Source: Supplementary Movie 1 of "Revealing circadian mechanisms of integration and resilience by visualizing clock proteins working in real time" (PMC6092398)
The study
The authors use high-speed atomic force microscopy (HS-AFM) to watch single molecules of purified Synechococcus elongatus clock proteins KaiA and KaiC, and ask how they interact on the scale of seconds or less.

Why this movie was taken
It belongs to a set comparing the two faces of the KaiC hexamer, with or without its C-terminal tentacles. Here native wild-type KaiC is immobilised on bare mica, an orientation the authors call CI end-up (N-terminal side facing the probe), and KaiA is in the buffer. There are no cells and no fluorescent markers: this is a single-panel topography image, in which brighter means higher. The packed objects are KaiC hexamers. The observation buffer contains magnesium but no ATP, at 25–28 °C. A title card opens the file and fades; the label gives 1.25 frames per second (0.8 s per image), with a clock in seconds at top left. Scale bar 15 nm. Whether KaiA is present from the first image is not stated, but it appears so.

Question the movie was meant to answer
Does KaiA interact with KaiC hexamers presented in this orientation, and if so, where and for how long?

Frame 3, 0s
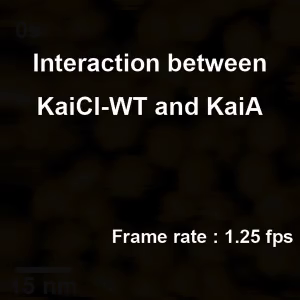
KaiC, the core of the cyanobacterial clock, is a hexamer of two stacked rings. The CI ring hydrolyses ATP slowly and, as other work shows, captures KaiB in the clock's night phase. The CII ring phosphorylates and dephosphorylates itself, and carries the flexible C-terminal tentacles. KaiA dimers are known to grip a tentacle and push CII toward phosphorylation. Later, KaiB on CI sequesters KaiA, and KaiC loses its phosphates.

KaiB is absent here, so that indirect route from KaiA to CI is closed. With CI facing the probe, the tentacles should point toward the mica and be hard for KaiA to reach. The experiment therefore asks whether CI itself offers KaiA a landing site. A bound KaiA should appear as extra height on or beside a hexamer, and visits shorter than the 0.8 s image time could be missed or caught only partly.

At 0 s, under the fading title, KaiC already forms a crowded layer of rounded particles about 10 nm wide, as expected for single hexamers, with gaps between some of them. The hexamers thus seem to remain assembled without added ATP, probably because they retain bound nucleotide. The image is too dim to resolve subunits or to judge whether any KaiA is bound.

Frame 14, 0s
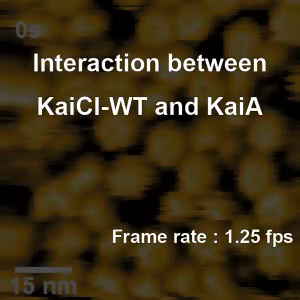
The KaiC layer has not changed. The clock still reads 0 s and the particles hold the same outlines and positions, so their brightening is the title fade, not KaiA adding height.

The clearer view does show that the hexamers are not all alike. Several in the middle of the layer are round, about 10 nm across and fairly even in height, as expected for KaiC standing upright with one ring face toward the probe. Others look narrower or elongated with a taller ridge; these may be tilted or crowded hexamers, or may carry KaiA, and one image cannot tell which. Some hexamers bordering gaps have ragged edges along the scan lines, so they may be shifting slightly during the scan, probably because they are only loosely held by the mica and lack neighbours on that side. KaiA binding would have to show as height that comes and goes on a hexamer that stays put.

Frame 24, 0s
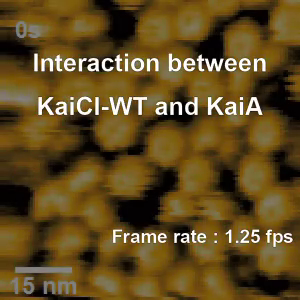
The KaiC layer still shows no change: the clock remains at 0 s and every hexamer keeps its place and outline, so this is the same scan emerging from the fade and says nothing yet about KaiA binding or leaving.

With more contrast, a few hexamers, including one near the top edge and one at the lower right, show a faint dip at the centre inside a higher rim. That fits a ring seen end-on. In crystal structures, KaiC is a double doughnut whose central channel is wide at the CI end and narrows at the CII end, so the dip is compatible with CI facing the probe, though it is too shallow here to prove orientation. Other hexamers lack it, perhaps because they are tilted or the tip is too blunt to enter the channel. These ringed hexamers are probably the most useful reference for later scans, since KaiA landing on the CI face should cover the dip or raise part of the rim.

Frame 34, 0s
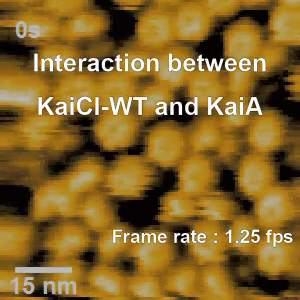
The KaiC layer is still caught in a single scan: the clock stays at 0 s and no hexamer moves or changes shape, so the gain in brightness is the fade and says nothing about KaiA binding.

The clearer contrast suggests that end-on rings are common, since some of the round hexamers in the middle of the layer also show a faint central dip or mottled top. The central gap is dark and empty, but the gaps near the right edge and at the lower right hold dim material far lower than the hexamers, in the lower-right one a faint particle roughly 5 nm across. It could be a KaiC fragment, loosely held protein or adsorbed KaiA. A KaiA dimer is about 65 kDa against roughly 350 kDa for a KaiC hexamer, so size alone does not exclude KaiA, and one scan cannot show whether the material exchanges. KaiA in solution would diffuse far too fast to be imaged, so the bare central gap does not mean that KaiA is missing from the buffer.

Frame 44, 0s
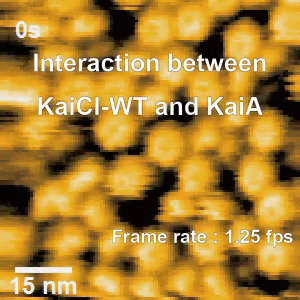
The KaiC hexamers are unchanged: the clock still reads 0 s and each keeps its place and surface relief, so this is the same scan, now near full contrast, and no KaiA arrival or departure can be read from it.

The relief now separates two kinds of hexamer. Some round ones near the centre carry small bumps around a shallow dip, as expected for subunits ringing the channel, though too blurred to count six. The low pair beside the central gap is instead broken into short bright dashes along the scan lines. Because each line takes only a small part of the 0.8 s scan, such dashes suggest something moving within the scan: probably loosely held hexamers rocking, or possibly KaiA touching briefly. Rocking should recur at these gap-edge sites, whereas KaiA should also raise height on steady, well-packed rings.

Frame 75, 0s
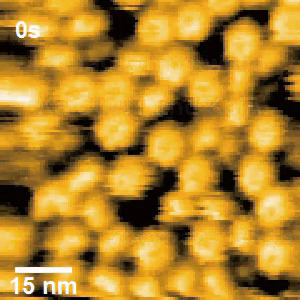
The KaiC layer has not changed: the clock stays at 0 s and each hexamer keeps its place, so the title's disappearance only completes our view of the starting state.

The uncovered upper-middle region holds more round hexamers with a shallow central dip, so end-on KaiC is spread through the layer. Between them, near the upper right, sit two narrow lumps roughly 5 nm wide and about as tall as the hexamers, which are probably tilted or squeezed KaiC. In the companion movie of CII-facing KaiC with KaiA, the particles added to the layer are much larger, about 9 by 12 nm, and stand clearly above it; these lumps do not resemble them.

The tallest object is an elongated one cut off by the left edge. It could be KaiC with something on top of it, including KaiA, but a stacked or upended KaiC fits as well, and distortion at the start of each scan line limits its shape. The gap at the upper left also contains dim, low material that could be weakly held KaiA, KaiC fragments or moving protein. Only later scans can show whether any of these comes and goes as transient KaiA binding would.

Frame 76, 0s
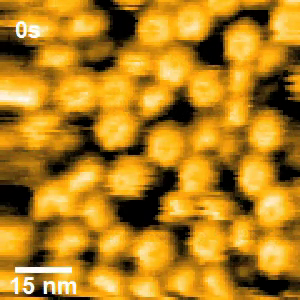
The KaiC layer has not changed: the clock still reads 0 s and every hexamer keeps its place and relief, so this is the same scan with the last trace of the title gone. No KaiA binding or release can be read from it.

The shallow dips and uneven rims of the round hexamers remain without the overlay, so they belong to the recorded topography and can serve as the baseline for later scans. A few rims are strongly one-sided already, notably on the upper of the two lower-right hexamers, probably because those hexamers sit tilted.

Just below the two narrow, tall lumps, a small particle about 4 nm wide sits between hexamers and is clearly lower than they are. It could be a KaiC fragment, a partly hidden hexamer or KaiA resting on the mica. It is well below the size and height of the particles that appear on CII-facing KaiC with KaiA in the companion movie, although KaiA lying low on mica need not look the same. If it is weakly held KaiA, it should probably shift or vanish within a few scans, while the ringed hexamers around it stay put.

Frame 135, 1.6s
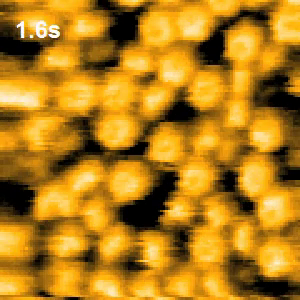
Most KaiC hexamers hold their places through the two new scans, with central dips still visible on several, and no large particle lands on the CI face. One small change deserves attention: on a ring near the right edge, beside the lower of the two narrow lumps, about half of the top is clearly taller than the rest at 1.6 s, beginning abruptly at one scan line. A brief KaiA contact could do this, but so could the hexamer tipping during the scan. In the companion movie of CI-facing KaiC without KaiA, rim heights also flicker between scans.

The rest of the movement is concentrated around the central gap. The streaky pair resolves into two separate particles at 0.8 s, then the one facing the gap turns ragged again by 1.6 s. The hexamer above and to the left of the gap loses its ragged edge, while the once-round one below is notched at 0.8 s and narrow and streaked at 1.6 s. Such recurrence at poorly supported sites favours loosely held KaiC rocking, perhaps nudged by the probe, over KaiA binding, which should add height.

The small, low particle remains in both scans, as does the dim material in the upper-left gap. That persistence weakens the case for weakly held KaiA; a trapped KaiC fragment or firmly adsorbed KaiA remains possible.

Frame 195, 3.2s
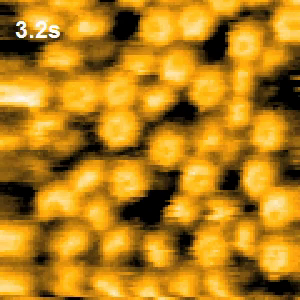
The CI face still shows no clear sign of holding KaiA: the well-packed KaiC hexamers keep their places, and by 3.2 s several show their central dip more sharply. The ring near the right edge that was half raised at 1.6 s is even again by 2.4 s, so whatever raised it was brief. The one-sided rims that stay tall on a few rings were there at 0 s on the same sides, which fits fixed tilt better than KaiA exchange.

A narrow lump beside that ring, the lower of the two near the upper right, stands taller only at 2.4 s. This could be a visit of about one scan or the lump rocking. Near the right edge, a streaky particle bordering the gap is reduced at 2.4 s and nearly gone by 3.2 s, more than the slight drift of the field explains. It probably left or tipped out of view; its identity is unknown.

Mobility continues around the central gap but changes hands. In the pair beside it, the gap-facing member is more compact at 2.4 s, while its partner turns ragged and then broadens into bright dashes by 3.2 s. The hexamer below the gap streaks at 2.4 s but is compact at 3.2 s. Loosely held KaiC rocking probably explains this; brief KaiA contacts remain possible. Faint, low material appears in the gap's upper arm only at 3.2 s. The small, low particle persists.

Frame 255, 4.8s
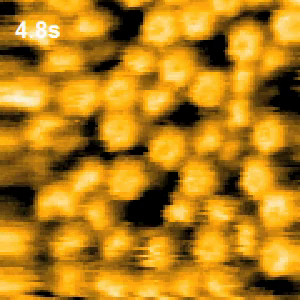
KaiC's CI face still captures no KaiA that lasts: the well-packed hexamers keep their places through 4.0 and 4.8 s. Their central dips sharpen on some and blur on others from scan to scan, probably through slight wobble and imaging noise, so a dip that disappears once is not evidence of KaiA covering the channel. The lowest of the hexamers at the lower right has a taller patch on its rim at 4.8 s. It carried a similar patch on much the same side at 0.8 and 1.6 s, so this site recurs. Repeated brief KaiA contact is possible, but a hexamer rocking about one edge would also raise the same side each time.

A ring near the top edge, beside a gap, shrinks at 4.0 s to a small tall spot with little over half its usual high area, then regains its round outline by 4.8 s. Such quick, reversible loss and recovery fits tilting better than loss of subunits.

The hexamer below the central gap, compact at 3.2 s, breaks into dashes again in both scans, and a narrow neighbour to the right of the pair turns ragged by 4.8 s. These returns to motion favour loosely anchored KaiC over KaiA exchange. The faint material in the gap's upper arm is gone by 4.8 s, so it was brief, but its identity remains open. The small, low particle now looks distinct from its taller neighbour.

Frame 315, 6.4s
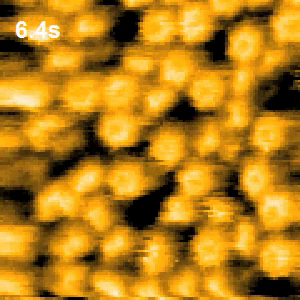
KaiC near the top edge makes the clearest change in these two scans. The ring that briefly shrank at 4.0 s is round at 5.6 s with its tallest side toward the layer's interior, but at 6.4 s it is ragged and its height has swung to the side facing its neighbouring ring. It adds no separate particle, so it is probably rocking to a new tilt rather than receiving KaiA.

KaiC's CI face still holds no KaiA that lasts. The taller rim patch on the lower-right hexamer is absent at 5.6 s, and only a weak rise is seen on that side at 6.4 s, so the patch at 4.8 s lasted about one scan. Several well-packed rings, including one left of centre and two flanking the central gap, show clearer dips at 6.4 s, so their channels look uncovered in that scan.

Around the gap, loosely held KaiC keeps changing posture. The hexamer below it is broader and notched at 5.6 s, then narrow and dashed again at 6.4 s. In the pair, the gap-facing member broadens over both scans, probably by tilting or settling, while its partner is compact at 5.6 s and ragged at 6.4 s. Low material again borders the gap's upper arm at 6.4 s. Its return could mean transient KaiA on mica, but a shifting KaiC edge fits too. The small, low particle remains, fainter.

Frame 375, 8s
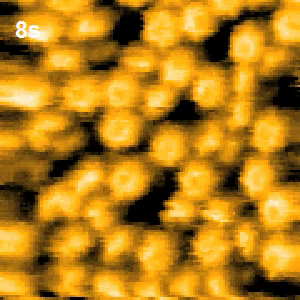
KaiC's CI face still shows no KaiA that stays. The well-packed hexamers keep their places through 7.2 and 8 s. The ring above and to the left of the gap shows a broad central depression at 7.2 s, with a taller patch on one part of its rim, and a narrower dip at 8 s. Its channel therefore looks open in both scans; the patch could be a KaiA contact of about one scan, but slight wobble or noise fits too.

The hexamer below the gap, narrow and dashed at 6.4 s, is broad and more rounded in both scans. It probably rocked more upright on the mica, since the broader shape is that of KaiC itself. The ring near the top edge keeps its new lean: its tall side still faces the neighbouring ring at 7.2 and 8 s, and its high part narrows. Two hexamers beside gaps are thus changing posture in opposite senses, as expected if each rocks on its own support. The pair stays restless: a ridge joins its members at 7.2 s, and both are streaked again by 8 s.

The low material beside the gap's upper arm has largely gone, so it was again brief and unidentified. The small, low particle persists with little change, favouring adsorbed protein over exchanging KaiA.

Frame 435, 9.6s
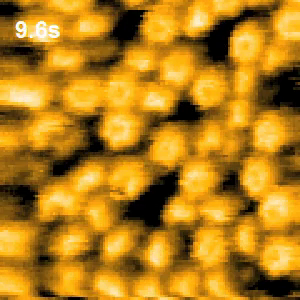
KaiC's loosely held hexamers still switch posture, while no KaiA stays on the CI face. The hexamer below the central gap, broad at 8 s, is narrow with a taller ridge at both 8.8 and 9.6 s, so its broader posture was temporary. It probably tipped so that the probe meets mainly its raised edge. The gain in height alone could suggest bound KaiA, but the simultaneous narrowing of the whole outline fits tilting better. Its smooth outline suggests this posture can be held for at least about a scan. The ring near the top edge goes the same way: leaning at 8.8 s, it is a narrow, taller particle by 9.6 s, with about two thirds of the high area it had at 0 s.

The ring above and to the left of the gap loses its clear dip in both scans, and by 9.6 s it has a streaked notch in its lower edge and a taller rim on the gap side. A KaiA contact is possible, but the notch points to the hexamer itself moving. The lower-right hexamer again carries a taller rim patch at 9.6 s on the side seen at 4.8 s, which suggests a preferred tilt, or repeated contact at one site. Better-supported rings left of centre and near the upper right keep open dips. The small, low particle persists at about its starting height, as does the tall object at the left edge.

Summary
KaiC is the clock's double-ring hexamer. In other work, KaiA promotes phosphorylation of its CII ring by gripping the C-terminal tentacles, which emerge only from the CII side [PMC3161067], while CI hydrolyses ATP and captures KaiB. Here the reported orientation presents CI to the probe, with the tentacles probably facing the mica, and KaiB is absent.

From 0 to 9.6 s, most KaiC hexamers stayed assembled and in place despite the lack of added ATP, probably because they retained nucleotide. Many showed a central dip, as expected for a channel seen end-on. No new large particle settled on these rings. Small height changes did occur: half of one ring near the right edge was raised at 1.6 s and even again by 2.4 s, and a rim patch on the lower-right hexamer came and went on much the same side (0.8–1.6, 4.8 and 9.6 s).

The clearest changes came from hexamers bordering gaps. The one below the central gap was round at 0 s, streaked at 4.8 s, broad at 7.2–8 s and narrow with a tall ridge at 8.8–9.6 s. A ring near the top edge shrank at 4.0 s, recovered by 4.8 s, leaned from 6.4 s and was narrow and tall at 9.6 s. The pair beside the central gap switched between compact and ragged. Loose anchoring and rocking, perhaps driven by the probe, explain this better than KaiA exchange.

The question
KaiA shows no lasting interaction with KaiC in this orientation, so I can assign neither a binding site nor a dwell time. The companion movies strengthen this reading. With KaiA and CII-facing KaiC, tall particles about 9 by 12 nm sit on the layer; some last one scan and others many seconds, and the scan-to-scan changes are several times larger, relative to each layer's relief, than here. CII-facing KaiC without tentacles lacks such particles. CI-facing KaiC without tentacles, with KaiA, fluctuates as much as this layer does, so the restlessness does not need tentacle-bound KaiA.

A few rings have tall one-sided rims, but these stayed on the same sides from 0 s, as fixed tilt would give. The brief patches could be short KaiA contacts, but rim heights also flicker in the companion movie of CI-facing KaiC without KaiA, although that one has ATP and shows a single enlarged hexamer. Visits much shorter than 0.8 s could be missed. Ruling out weak binding still needs a KaiA-free movie in this same buffer and packing, and confirmation that KaiA was active in this chamber.

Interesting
KaiC can apparently change posture without leaving its site. The ring near the top edge recovered its round outline within one scan after 4.0 s, so tilting is more likely than subunit loss. I am fairly confident of the shape change and moderately confident of tilting. Varying probe force and scan direction, with and without KaiA, would test this.

The lower-right hexamer's recurring rim patch may mark a preferred tilt or a site of repeated contact. My confidence that it is KaiA is low; faster scans before and after adding KaiA would separate the two.

The tallest object, at the left edge, persists from 0 to 9.6 s. It could be KaiC carrying bound protein, or stacked or upended KaiC; a tall object also persists beside tentacle-free KaiC in the companion movie, so height alone does not identify KaiA. Two narrow, tall particles near the upper right also persist, perhaps KaiC held on its side, and the lower of them is taller for one scan at 2.4 s. A smaller, lower particle beside them barely changes and could be a KaiC fragment, tilted KaiC or adsorbed KaiA. Imaging before and after adding KaiA, then washing, would test which of these depend on it, and a size tag on KaiA could identify it.

